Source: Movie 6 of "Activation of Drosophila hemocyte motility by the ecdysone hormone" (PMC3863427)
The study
The authors take hemocytes (blood cells) from Drosophila larvae and white pre-pupae, culture them outside the animal, and test whether 20-hydroxyecdysone and its receptor affect cell shape, behaviour and cytoskeleton.

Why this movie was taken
It is a control for experiments with a dominant-negative ecdysone receptor. Early third-instar larval hemocytes carry the UAS-EcRB2(F645A) construct but no GAL4 driver, so the dominant-negative receptor should not be expressed. The cells were incubated ex vivo with 10% (v/v) ecdysone medium for 3.5 h, then filmed. Single bright-field panel, no fluorescent marker; the ex vivo cultures are on collagen IV. Stated rate 1 frame per 15 s; printed clock runs from 00:00 to 20:00 (about 20 min). Scale bar 10 µm.

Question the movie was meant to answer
How do the shape, cell edge and position of these ecdysone-treated control cells behave over time?

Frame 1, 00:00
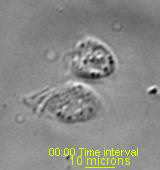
These two cells are larval hemocytes, most likely plasmatocytes, the macrophage-like cells that make up most of the fly's blood. In other work, plasmatocytes spread on matrix through integrin adhesions, push their edge out by Rac- and Arp2/3-driven actin assembly, and pull in the rear with myosin II. They become more migratory around pupariation, when 20-hydroxyecdysone binds its receptor EcR, paired with Ultraspiracle, and changes transcription. Early third-instar cells precede that large pulse, so the added hormone asks whether they can be pushed early toward this behaviour. Without GAL4 the dominant-negative receptor should stay silent, leaving endogenous EcR free to respond.

After 3.5 h in hormone, both cells are attached and asymmetric. The lower cell, with a body nearly 20 µm long, extends a thin, granule-free sheet from one end, thrown into several ridges that are probably actin-rich ruffles, though retracting membrane folds would look similar. Its neighbour is more compact and higher in contrast, so probably thicker and less spread, with only a faint fringe on one flank. Dark granules and brighter, vacuole-like bodies fill both cells, as expected of phagocytes. One frame cannot show whether either edge is advancing, or whether ecdysone caused these shapes.

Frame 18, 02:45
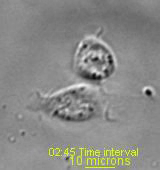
Both cells are remodelling their margins within tens of seconds while their bodies stay nearly in place, so protrusion is not yet being converted into migration. In the lower cell, the ridges at the original protrusive end rearrange by 00:45 into branching, finger-like folds, then into a tapered fan that is shorter and fainter by 02:45. This turnover strengthens the case for actin-rich ruffles on a thin lamella, with retraction shortening the fan later.

The two cells also appear to be joined at their margins. The upper cell's fringe draws out by 00:30 into a thin line that runs down its flank to the lower cell's edge and fades by about 02:15. That line is probably lamella stretched from a shared contact, or two overlapping sheets. From about 01:00, folds also appear at the far side of the contact, strong at 01:30 and a bent ridge by 02:45. Their base lies where the cells meet, so either cell, or an overlap of both, could have made them. If they are the lower cell's, Rac-Arp2/3 activity is not confined to one front and its polarity is unsettled.

The upper cell raises a roughly 3 µm projection at its far end from 02:15. Without untreated cells, this activity cannot be credited to ecdysone.

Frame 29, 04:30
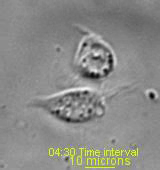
The two cells begin to come apart while the lower cell shifts its strongest protrusive activity to the end opposite its original fan, perhaps an early reversal of polarity, though its body has not advanced that way. A short stalk about 3 µm long bridges the upper cell's base and the lower cell's shoulder until 03:30 and is gone by 04:00, when the gap starts widening, from about 2.5 to 3.7 µm by 04:30. The stalk could be a small adhesive bridge or a fold in overlapping lamellae.

The original fan narrows to a smooth, tapered tail by about 03:30, as expected if Rac-Arp2/3 activity falls there and the membrane retracts. At the other end, folds expand at 03:15 into a broad, roughly triangular veil, collapse into two finger-like ridges by 03:45, and become a thin process about 13 µm long by 04:30. Once the stalk has gone, these ridges clearly root on the lower cell. They are probably folded lamella stiffened by actin, although bundled filopodia could look similar.

Beside them, a fold rounds into a loop about 3 µm across from 04:00. It could be a ruffle closing into a macropinosome or a pressure-driven bleb; uptake is not shown.

The upper cell's projection lies down along its margin, then becomes a longer process pointing the other way.

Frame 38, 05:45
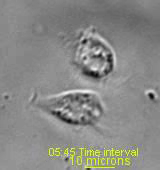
The two cells keep drawing apart, each body shifting by 1 µm or less away from the other, so the gap between their margins grows from about 3.7 to 5 µm by 05:45. The shifts are opposite, which rules out stage drift. In embryos, colliding hemocytes link their actin networks, build tension and then repel each other within minutes (PMC4398973). A slow form of that is possible here, but two separate retractions would look the same.

The lower cell is not settling on a new front: its ruffling moves around the perimeter, which weakens the case for a polarity reversal. The long ridge is sharp at 04:45, splits into two diverging lines by 05:00 and fades by 05:45. Meanwhile a fold appears off the underside at 04:45, branches by 05:15, then dwindles, and a short curved ridge stands at the tail tip by 05:45. Several folds lie clear of the granular body, so both cells probably have a wide, very thin lamella that bright-field barely shows, and the long process was more likely a crease in it.

The loop now lies as a bright body inside a smooth margin, which fits macropinosome uptake better than before, though a bleb lying over the cell could look similar.

The upper cell's process breaks up into small ruffles, roughening its formerly taut flank by 05:30.

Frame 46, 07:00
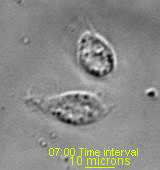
The cells complete most of their separation while building and dismantling folds within tens of seconds: the gap between their margins widens from about 5 to 6.4 µm by 07:00, as the upper body draws back and the lower one settles slightly the other way. A last link may appear between them. Faint parallel folds at 06:00 gather into one sharp ridge that spans the gap at 06:15, break into a small remnant by 06:30 and are gone by 07:00. This is probably a ruffle on one cell's thin lamella, or on overlapping lamellae; a brief adhesive bridge is possible, but the separation neither stalls nor speeds up around it.

The lower cell's underside fold, which had dwindled, revives into a process about 9 µm long by 06:15, then swings upward and shortens to a pointed tip. With ridges forking and crumpling at the opposite end, the cell becomes a spindle active at both poles, so polarity remains unsettled. Its bright rounded body is no longer distinct from 06:30. A macropinosome could have shrunk or moved, but bleb retraction fits too, weakening the uptake reading.

The upper cell loses its flank ruffles by 06:45, leaving a smoother, narrower outline with thin projections at its far end, consistent with local actin disassembly and cortical tension.

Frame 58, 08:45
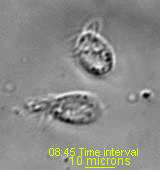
The lower cell is concentrating its membrane activity at one pole, which is the clearest asymmetry since its activity began to wander. At the crumpled pole, ridges condense into a forked stalk by 07:15, then a delicate arc about 9 µm across stands out on the side facing the neighbour at 07:30. The arc flattens by 07:45 and lies along the margin by 08:15. Its granule-free interior supports a thin lamella whose edge lifts and folds back, probably a Rac-Arp2/3-driven ruffle. Such folding could trap fluid, but no uptake is resolved. Spikes sprout beneath, and this pole becomes a thick, ruffled taper about 10 µm long. The opposite tip shrinks and is almost gone by 08:45, perhaps through local contraction or loss of adhesion. The granular body has not advanced, so this is not migration.

The upper cell's smooth phase was brief: spikes return at its far end and one flank, joining into an arched fold by 08:15 that persists, while the side facing its neighbour stays smooth.

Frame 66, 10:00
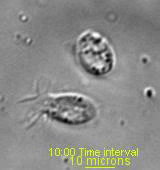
The lower cell may now be converting its one-sided activity into movement: its granular body and smooth opposite end shift together about 2 µm toward the ruffled pole, mostly after 09:15, while its neighbour stays in place, arguing against stage drift. This is the first sign of net advance, though too small to call sustained migration. Rac-Arp2/3 protrusion and new adhesions at that pole, with myosin II contraction behind, could produce it; relaxation of a stretched cell could too.

The thick taper condenses into a dark ridge by 09:15, then opens out. An upright fold appears on the side facing the neighbour by 09:30, and by 10:00 a faint loop and separate ridges, the longest about 7–8 µm, fan out from the pole. They probably crease one broad, thin lamella, though separate processes are possible.

The upper cell's arched fold sinks into a bright cap by 09:30 that shrinks to a small remnant by 10:00 as its flank spikes fade, so local actin disassembly or membrane retraction is probably restoring a compact, non-travelling outline.

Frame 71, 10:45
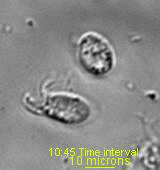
The lower cell continues its small advance, now mainly by drawing in its rear: the smooth trailing end moves about 2 µm toward the ruffled pole, mostly after 10:15, while the granules shift less and the front of the body barely moves. The body therefore shortens, which fits rear detachment and myosin II contraction better than front-led pulling, though elastic recoil remains possible.

At the leading pole, two separate folds join by 10:15 into one sinuous ridge, supporting a single creased lamella. Both arms curl back by 10:30; by 10:45 the outer one thickens into a hook about 7 µm long. Rac-Arp2/3-driven ruffling could produce this, and the hook resembles an open macropinocytic cup, but it does not close.

The upper cell stays anchored, and the bright remnant of its cap fades by 10:15.

A granular mass with a slender process, possibly another hemocyte, enters nearby between 10:30 and 10:45, too fast for crawling, so it is probably drifting in loosely attached.

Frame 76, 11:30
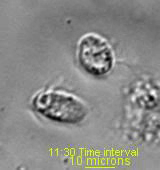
The lower cell folds its ruffled front back onto itself, and the structure left behind is the best macropinosome candidate so far. The hook curls into a cup by 11:00 and collapses against the body by 11:15; by 11:30 a ring about 4 µm across lies inside a smooth, rounded pole. Rac-Arp2/3-driven folding followed by membrane fusion could produce this, but a coiled ruffle resting on top would look similar and no sealing is resolved. The granular body and rear shift only another 1–2 µm toward this pole, so the slow advance continues.

The arriving mass now looks like a cluster, a fragmenting cell or a shred of tissue such as fat body: at least two beaded, vesicle-rich parts move together about 20 µm in 45 s, probably carried by fluid. Their slender process travels with them and meets or overlaps the upper cell's flank by 11:30. That cell neither moves nor deforms, so firm adhesion is unproven.

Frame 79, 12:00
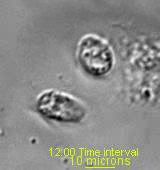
The lower cell stops advancing and contracts, so its progress since 09:15 looks more like a short, partly reversible shift than sustained migration. Its ruffled pole draws back about 2 µm while the rear creeps forward less than 1 µm, shortening the body from about 19 to 16–17 µm. Folds facing the neighbour flatten onto the margin by 11:45 and are gone by 12:00. Weaker Rac-Arp2/3 protrusion with continued actomyosin tension could explain this. Thin lines beneath the retreating pole stay outside it, probably still-attached lamella or retraction fibres. The ring becomes a smaller, distorted oval; a macropinosome could shrink this way, but an uncoiling ruffle fits equally well.

The vesicle-rich masses travel another 12–13 µm with much of their internal pattern intact, and their slender process slips past the upper cell, so contact produced no lasting adhesion. Flow is the likely cause, since loose particles shift too. The upper cell keeps its position and outline, apparently firmly anchored, while its internal granules rearrange slightly.

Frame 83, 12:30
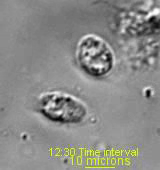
The lower cell keeps withdrawing its formerly ruffled pole, so most of its earlier advance was not consolidated. That pole draws back about 1 µm, mostly between 12:15 and 12:30, while the smooth rear shifts only about 0.5 µm the same way. A slight reversal of the body thus replaces the rear's forward creep. The lines beneath the pole shrink by 12:15, leaving a faint fringe and short point, as expected if thin lamella or retraction fibres release or flatten. Low Rac-Arp2/3 activity with continuing actomyosin tension could explain this. The oval persists at 12:15 but is unrecognisable by 12:30 as neighbouring granules rearrange; uncoiling now seems as likely as macropinosome shrinkage or movement.

The upper cell stays anchored and smooths the last bright thickening on its flank, despite the vesicle-rich masses sliding past by another 11 µm, pattern largely intact, supporting passive flow. A small round body beside the lower cell's rear appears by 12:15 and then shifts about 2 µm, so it is probably drifting debris rather than a bleb.

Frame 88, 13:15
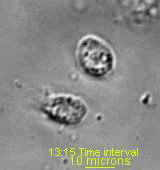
The lower cell shifts from plain withdrawal to withdrawal with renewed, weak edge activity at its formerly ruffled pole. The shoulder facing the neighbour draws back about 2–3 µm, mostly after 12:45, leaving a shorter, more oblique body. The smooth rear barely moves, so the slight reversal has stalled. Meanwhile a faint spike rises off that shoulder by 12:45, forks by 13:00 and shrinks to a stub beside it by 13:15. It stands outside the granular body, which fits a small Rac-Arp2/3-driven fold on still-attached thin lamella, though a filopodium or a fibre left by retraction could look similar. Sustained cortical tension would explain why it wins no ground.

Granules in both cells redistribute, most clearly in the upper cell's centre, but the upper cell stays smooth-edged and anchored. The vesicle-rich masses drift about 17 µm farther and largely leave, without disturbing it. The small round bodies around both cells are probably drifting debris; one beneath the lower cell could be a bleb.

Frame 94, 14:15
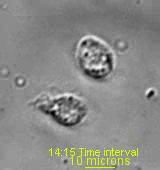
The lower cell switches from withdrawal back to strong protrusion at the pole it had been drawing in, so that region kept its ability to ruffle. The shoulder spike persists at 13:30 beside a faint arch on the neighbour-facing flank. By 13:45 several folds fan out from the pole, and by 14:00 they gather into a looped, pointed ruffle that extends about 7–8 µm beyond the granular body by 14:15. Renewed Rac-Arp2/3 assembly on lamella that stayed attached probably drives this; refolding of slack membrane could contribute.

The granules meanwhile withdraw from this pole, leaving a rounder body about 12–13 µm long behind a narrow neck. Cortical contraction could squeeze organelles out of the thin front. The rear holds its place, so protrusion again precedes any advance. The loops could trap fluid, but none is seen to seal.

The upper cell stays smooth and anchored, with little granule rearrangement, as small round bodies drift past it.

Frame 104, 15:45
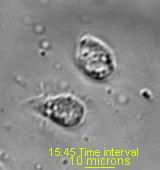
The lower cell opens its gathered ruffle into a broader front and begins refilling it with organelles, so protrusion is again accompanied by a small advance. The looped ruffle crumples near the neck by 14:30, fine spikes radiate from that pole by 15:00, and a sinuous ridge about 8 µm long runs outward by 15:15. By 15:45 this has become a fainter, granule-poor wedge reaching about 3 µm beyond the earlier tip. Rac-Arp2/3 assembly probably spreads the lamella, with folds flattening as it adheres; filopodia could explain some spikes. Short folds stand apart from the body on both flanks, supporting a wide, nearly invisible sheet.

Granules and bright vesicle-like bodies move about 2 µm into the former neck, while the rear follows by roughly 1 µm. Front tension or myosin II contraction behind could drive this, but earlier shifts reversed, so it is not yet migration.

The upper cell stays anchored but becomes slightly more angular as its granules rearrange, suggesting modest cortical remodelling.

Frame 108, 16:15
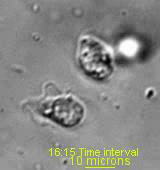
The lower cell now ruffles along the sides of its lamella as well as at the tip, without gaining ground. By 16:00 the short fold on its neighbour-facing flank has become a rounded, granule-free arch about 5 µm wide, and by 16:15 this stands more sharply. The tip, still a thin point at 16:00, then curls into a small hook, while a wavy contour appears along the opposite flank. These margins, well outside the granules, are the most direct support yet for a wide, thin sheet. Rac-Arp2/3 assembly could lift its edges; a pressure-driven bleb could explain the smooth arch, but its place where a fold already stood favours a ruffle. None of these folds seals. Body and rear stay put, so the small advance has paused.

The upper cell remains anchored. A rounded object, probably a floating cell out of focus, arrives beside it by 16:15; its halo may explain the brighter, more angular flank, so contact or a response is unproven.

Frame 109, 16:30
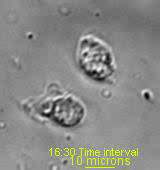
The lower cell is folding its thin lamella more tightly instead of extending it. The arch on its neighbour-facing flank gains an inner contour and now resembles a loop about 4–5 µm across, while the hooked tip crumples into a compact, dark-edged fold. The fold along the opposite flank sharpens beside the neck. Continued Rac-Arp2/3 assembly could curl these edges inward, though slack membrane buckling under tension would look similar. The loop could be an early macropinocytic cup, but no sealing is resolved. Granules and rear essentially hold their place, so the advance remains paused.

The upper cell extends a spike of about 3 µm at the end facing its neighbour, and a small bump stands on the adjacent flank, so its smooth phase is ending without movement; a short filopodium or small ruffle fits. The presumed floating cell has gone within 15 s, and the bright, angular corner beside it has faded too. This supports an optical halo and shows no lasting adhesion, but whether its passage prompted the spike is unknown.

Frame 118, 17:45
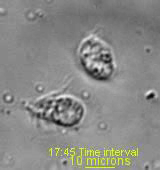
The lower cell stops constricting behind its ruffled pole and lets organelles flow back into the front. First, at 16:45, the crumpled margin along the outer side of that pole straightens into one thick, dark ridge about 10 µm long; it breaks up by 17:00 and is replaced by a broad, fringed fan at 17:15. This looks like a ruffle standing on the lamella and then flattening. Granules and bright bodies enter the neck from about 17:00. By 17:45 the neck has widened into a granule-filled taper, making the cell a teardrop, while the rear stays put and the tip gains no ground. Local relaxation of cortical tension, or pressure from actomyosin contraction in the body, could drive this refilling; it is elongation of the contents, not yet migration.

The neighbour-facing loop opens into short folds by 16:45, arguing against a sealing macropinocytic cup. A straight process then projects toward the neighbour by 17:00, and by 17:30 is continuous with a ridge running back along the flank, about 14 µm in all at 17:45. This continuity favours a creased lamella edge over a lone filopodium; it does not visibly reach the neighbour.

The upper cell loses its neighbour-facing spike by 16:45, then extends thin projections about 3 µm long at its far end, still anchored.

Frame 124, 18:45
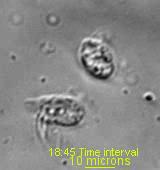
The lower cell reverses its brief refilling. Granules withdraw about 3 µm from the taper, mostly after 18:00, leaving a blunt body while thin, granule-free membrane fans out around it. Short folds on the underside brighten by 18:00, lengthen by 18:30, and by 18:45 form a paired, curved ridge about 9–10 µm long sweeping away from the neighbour. A flat wedge about 5 µm long also projects from the old tip. Rac-Arp2/3 assembly probably lifts these edges from one broad lamella as cortical tension squeezes organelles back, though buckling of slack membrane is possible. The rear stays put, so the protrusive direction has split without any advance.

The neighbour-facing process ends short of the upper cell at 18:00, nearly vanishes by 18:15 and returns shorter by 18:30, as expected of a transient fold rather than a tether; the dark particle at its end is probably debris.

The upper cell's thin far-end projections become an arched veil about 7 µm wide by 18:15–18:30. By 18:45 the veil has folds, and beneath it the cell's smooth bright rim is interrupted at one point. This resembles a ruffling lamella beginning to deform the body edge, and the cell remains anchored.

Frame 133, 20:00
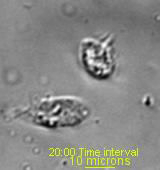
The lower cell sweeps its large fold along the underside and folds it down while lengthening at both ends, so it finishes active but without clear directional migration. The paired ridge straightens by 19:00, fades as its base shifts about 3–4 µm toward the rear by 19:30, then stands out sharply at 19:45, in line with a bright streak across the body. By 20:00 the outer part is gone, leaving a thickened, high-contrast margin there. This fits a Rac-Arp2/3-driven ruffle collapsing onto the cell, though it could have left focus; trapped fluid is possible, but no sealing is resolved.

The old tip's wedge narrows, then becomes a looped process about 10 µm long. Granules refill the adjacent pole as the rear moves about 2 µm the opposite way, consistent with relaxed cortical tension and spreading rather than advance.

The upper cell undergoes one of its largest shape changes so far. From 19:00 a cleft opens where its rim was interrupted and by 19:15 reaches about 4–5 µm into the granular body; the dense granules leave the corner beyond it, and by 20:00 two spikes about 4 µm long rise from its mouth. Local cortical contraction pulling the edge inward would explain this, but a ruffle folding back across the top of the cell could look similar. Its base stays anchored. Ecdysone's contribution remains untested without untreated cells.

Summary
The two hemocytes start almost touching, come apart, and then behave as anchored cells whose cortex is restless. In other work, Rac and SCAR-Arp2/3 build plasmatocyte lamellipodia and integrins anchor them (PMC4194352), while myosin II contracts the cell. That balance probably operates here, but no molecule was imaged.

Thin membrane lines and a short stalk link the cells until about 03:30. The gap between them then widens steadily, from about 2.5 to nearly 7 µm by 07:15, as the bodies shift in opposite directions; a last ridge spans it at 06:15.

The lower cell begins with folds on a thin lamella at one end (00:00), then ruffles at several sites until about 07:00. It concentrates activity by 08:45 at the pole away from its neighbour, shifts about 4–5 µm that way from 09:15 to 11:30, then contracts to a shorter body with few folds (12:00–13:15). The same pole protrudes again by 14:15, and arches reveal the lamella at 16:15. Granules enter the neck by 17:45, withdraw by 18:45 and return by 20:00, when the body is about 19 µm long.

The upper cell narrows from about 15 to 13 µm by 07:00, then alternates between a smooth outline (12:00) and brief projections (08:45), and ends with a cleft about 4–5 µm deep (19:15–20:00). A passing vesicle-rich mass (10:45–13:15) left no visible lasting effect on either cell.

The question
The movie answers the descriptive question clearly for these two cells. Their edges remodel within 15–60 s, and their shapes change reversibly (compare 00:00, 12:00, 16:15 and 20:00). Neither migrates persistently: the lower cell ends about 4–5 µm from its starting position and the upper about 1 µm. Two small background particles shift together, one of them by about 2 µm by the end, so stage drift contributes. Allowing for it leaves roughly 3 µm for each cell, in opposite directions, partly from shape change.

As a control, it answers only partly. In companion movies of this paper, matched to their captions by file order, untreated larval cells and cells with the driven dominant-negative receptor stay rounder, hold their places and keep most of their folds close to the rim. The undriven cells here reach farther and change shape more, which fits a hormone response that needs EcR. In other work, dominant-negative EcR in hemocytes likewise blocks the shape change and leaves them largely immotile (PMC3812043). But these are a few cells chosen as best representatives, filmed from 3.5 h onward, so the size of the effect cannot be judged.

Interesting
1. The cells separate after contact (03:45–07:15), and the lower cell later favours the pole away from its neighbour, reusing it after withdrawing it (12:00–14:15). In embryos, colliding hemocytes link actin networks, build tension and repel each other (PMC4398973). I am confident of the separation, but not of its cause: it is slow, and chance retraction, matrix patches or adhesions left at that pole could do the same. Lifeact and zyxin imaging of many pairs, against lone cells, would test it.

2. The lower cell's granules leave the protruding pole while thin membrane expands (14:15, 18:45), then re-enter (17:45, 20:00). Cortical contraction may alternate with spreading. I am fairly sure of the pattern, but not its cause. Imaging myosin II and F-actin reporters, with and without a Rho kinase inhibitor, would test it.

3. The lower cell makes loops and a ring resembling macropinocytic cups (04:00–05:45, 11:00–12:30). Some fluid uptake is possible, but I never saw sealing, and the 16:30 loop opened again, so confidence is low. Fluorescent dextran with a membrane marker, and an ecdysone-free comparison, would show whether uptake occurs and whether the hormone changes it.

